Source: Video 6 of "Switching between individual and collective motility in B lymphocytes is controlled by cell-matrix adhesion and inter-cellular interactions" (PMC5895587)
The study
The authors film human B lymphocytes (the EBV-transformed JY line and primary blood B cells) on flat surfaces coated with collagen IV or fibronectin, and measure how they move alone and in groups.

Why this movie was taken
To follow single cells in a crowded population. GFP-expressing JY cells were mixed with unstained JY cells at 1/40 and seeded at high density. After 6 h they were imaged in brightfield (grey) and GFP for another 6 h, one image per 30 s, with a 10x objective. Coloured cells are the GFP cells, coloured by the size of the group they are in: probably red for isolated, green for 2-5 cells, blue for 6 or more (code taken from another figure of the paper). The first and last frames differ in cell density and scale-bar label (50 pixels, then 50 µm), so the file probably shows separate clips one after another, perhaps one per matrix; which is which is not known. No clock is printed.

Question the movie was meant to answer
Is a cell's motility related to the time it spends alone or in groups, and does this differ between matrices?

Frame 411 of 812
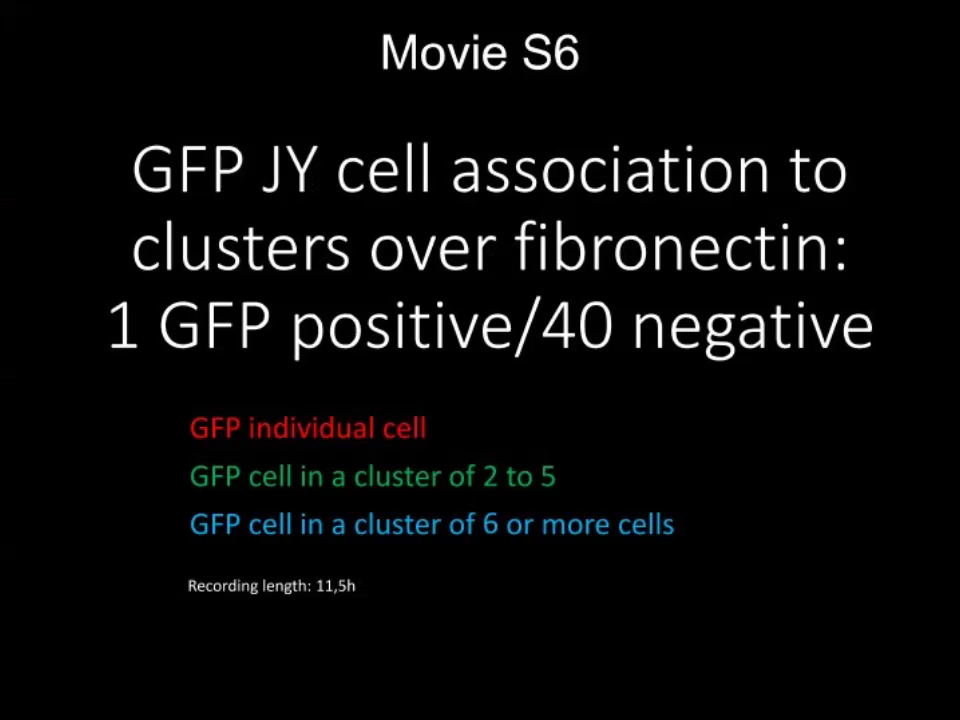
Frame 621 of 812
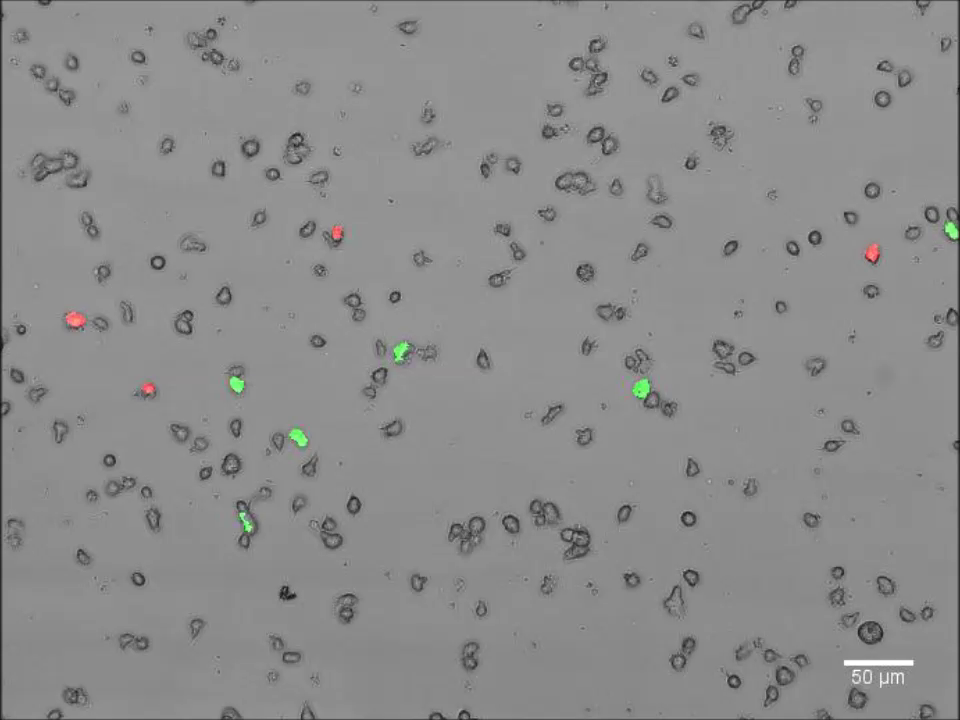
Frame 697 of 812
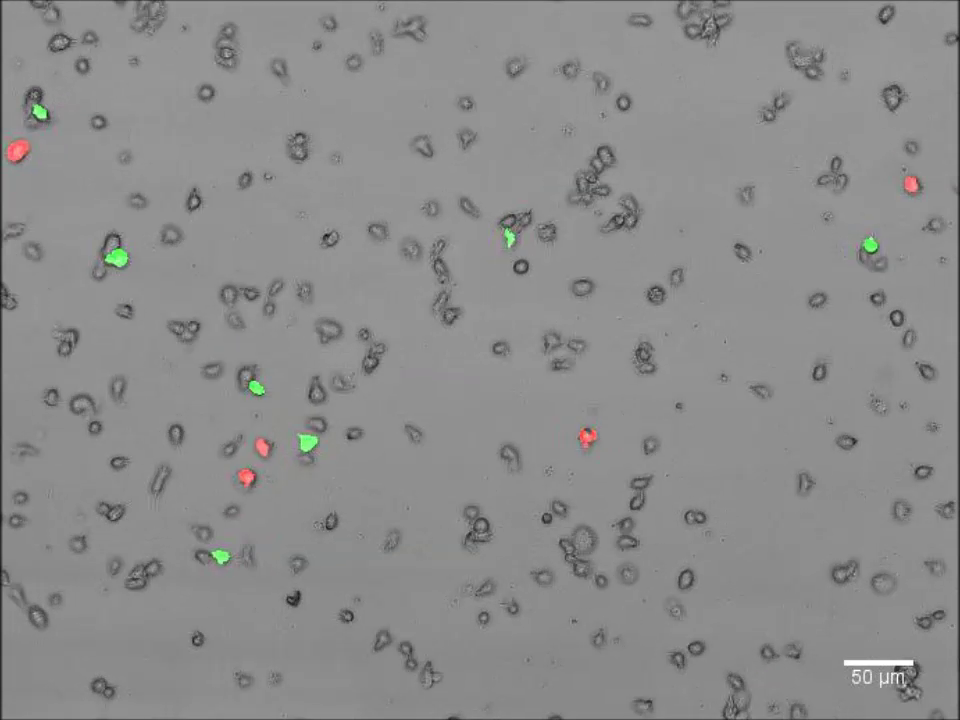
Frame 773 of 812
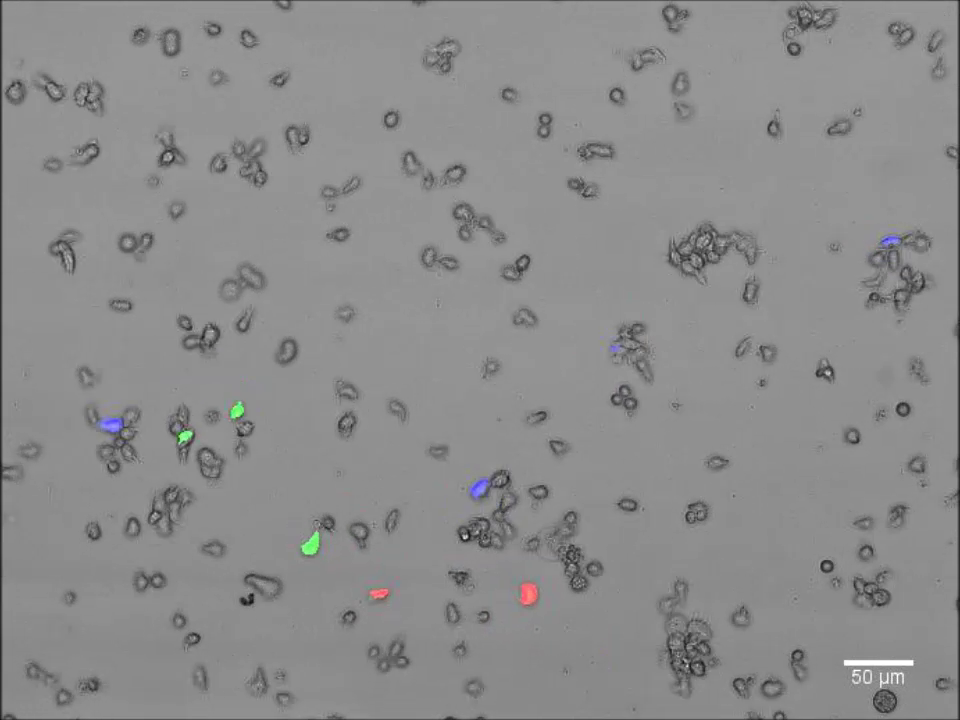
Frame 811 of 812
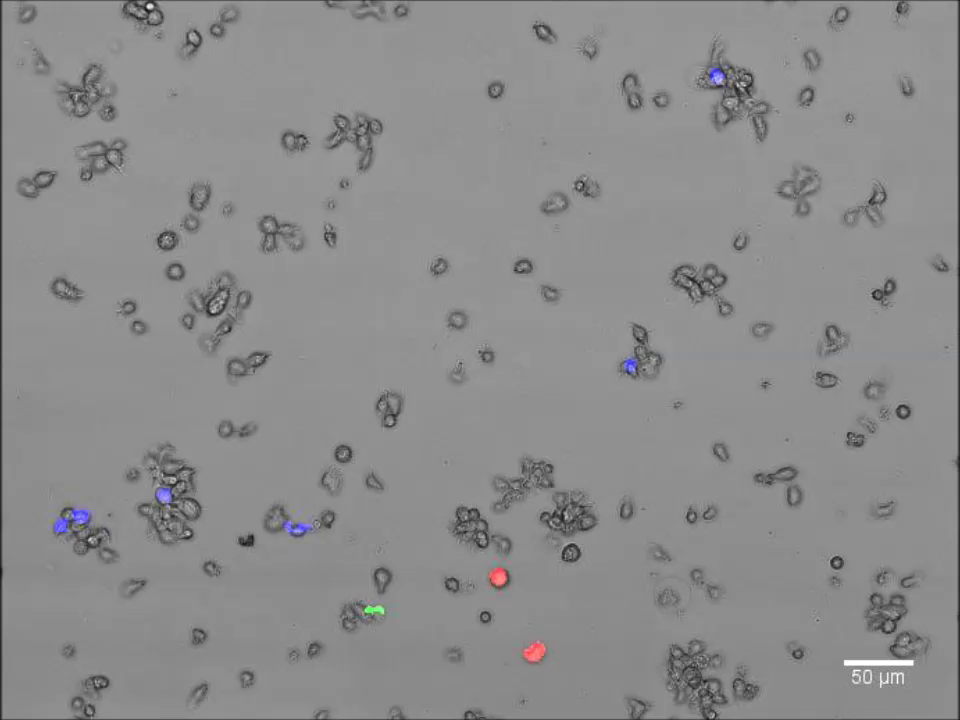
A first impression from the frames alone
A GFP cell immobile for about 10 h vanishes from its spot after a large cluster forms around it. In the sampled frames from 621 to 793 (about 10.3 h at 3.6 min per frame), a GFP cell sits at nearly the same place near the right margin, usually alone or with few neighbours. A rosette gathers around it by 773–776 and has become a large dense cluster touching the margin by 793. At 811, about 65 min later, neither the GFP cell nor a comparable cluster is at that place. The notes describe the recruitment but not this ending. A likely reading (inference) is that the collective pulled a poorly motile or matrix-stuck cell loose and carried it, probably over the edge or toward the upper right. This would make clusters a transport mechanism for cells that do not crawl, and would mean that the motility of a grouped cell can be that of its neighbours. It is the reverse of the collagen IV event in which a departing cluster left a passive cell behind. Loss of GFP segmentation, death, or cluster dispersal are alternatives.

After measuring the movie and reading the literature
A stuck B cell leaves with its cluster
One human B cell that stayed on one spot of fibronectin for about 8 hours was twice displaced and returned while touching a few neighbours, then left the field of view inside a larger cluster; whether the cluster carried it or it crawled along cannot be told from the movie.

What the movie cannot settle comes first. Carrying needs evidence that the cluster supplied the force; there is no force, adhesion or actin readout, and the one test that could be run, whether the cell's steps follow those of the unstained cells around it, did not come out (x r=0.30, p=0.32). That test is weak, because the image margin cuts the cluster and decoded frames are about 7 min apart.

The observation itself is confirmed, for one cell. A GFP-labelled JY cell on fibronectin held one spot from frame 621 to 753, about 8 h at the inferred frame interval, with a median distance of 2.2 µm from it. It changed shape, so it was probably alive. Fixed landmarks exclude drift. From 755, with a few neighbours attached, it was displaced about 15 µm up and returned, then about 16 µm right and returned. From 787 to 803 it moved 47 µm to the right inside a cluster of roughly ten or more cells, at first on the trailing side. By 805 only the cluster's edge was visible, and then nothing. The cell did not fade or die in view; it left the field with the cluster.

Counts limit the claim. Of six GFP sites held for 14 or more decoded frames on fibronectin, this is the only one that ended in a departure inside a large cluster. Another began moving while isolated, so held cells can restart unaided. On collagen IV one quiet GFP cell was taken up by a large cluster and displaced with it, but another stayed at its spot for the whole clip while clusters formed and dispersed around it. Many immobile unstained objects were lost with little crowding. In favour of passive movement, dark debris in the same clip was shifted twice during visits by single cells.

I put partly passive carrying at about 50% and resumed crawling within the cluster at about 35%. The first reader's wider claim, that clusters transport cells that do not crawl, is not shown.

The paper shows poorly moving attached cells (Fig. 2), GFP-cell speeds alone and in clusters (Fig. 5D, S6B), and proposes leader-pulled clusters on collagen IV. It does not describe this event. Group transport of passive cargo by crawling cells is known in Dictyostelium (PMC6364505). What remains is one time course worth a test with labelled, adhesion-locked cells and adhesion imaging.

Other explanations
1) The cell resumed its own crawling and travelled within the cluster: about 35%. For: a held GFP cell on fibronectin did start moving alone; the cell stretched actively-looking at 745 and 769-775; no step-by-step coupling was found. Against: it twice returned to its spot, and the paper finds no speed change on joining clusters on fibronectin. Not excluded.
2) Spontaneous release from the matrix that coincided with the cluster: about 14%. For: immobile objects are often lost without crowding. Against: the displacements begin with contact.
3) GFP loss, death, cluster dispersal, drift or identity swap: about 1%. Against: strong signal to 803, the cluster is seen leaving at 805, landmarks fixed, no other GFP cell close by.

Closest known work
Nearest: PMC5895587 (source, opened). Same: cells, matrix, movie; poorly moving attached cells; leader-pulled clusters proposed for collagen IV. Differs: population averages only. PMC6364505 (opened at passages). Same: single crawling cells and multicellular clusters carry passive objects (Dictyostelium). Differs: inert cargo, other organism. PMC9849799 (not opened; abstract opening): nonmotile bacteria hitchhike on motile ones.
Left as new: one time course of a matrix-held living B cell displaced reversibly by few neighbours and leaving with many. The lymphocyte-cluster paper cited as reference 7 was not found and not read.

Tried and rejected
Occupancy crowding test saturated, discarded. Corrected test: immobile objects lost at above-usual crowding (fibronectin 33 lost, mean percentile 0.75, p=0.00015; collagen 48, 0.60, p=0.046), not used, because crowding makes the detector merge or lose objects. Co-movement by fixed-window texture centroid: steps not correlated. Held-site census of GFP cells: fates by nearest blob, identity uncertain, only four cells checked by eye (this one and). Template matches to debris are unreliable when overlain by a cell. Video 3 uninformative. The reader's collagen event in which a cluster left a passive cell behind was not located or checked. Literature searches without direct match: checks. Not possible here: force, adhesion or inhibitor tests.

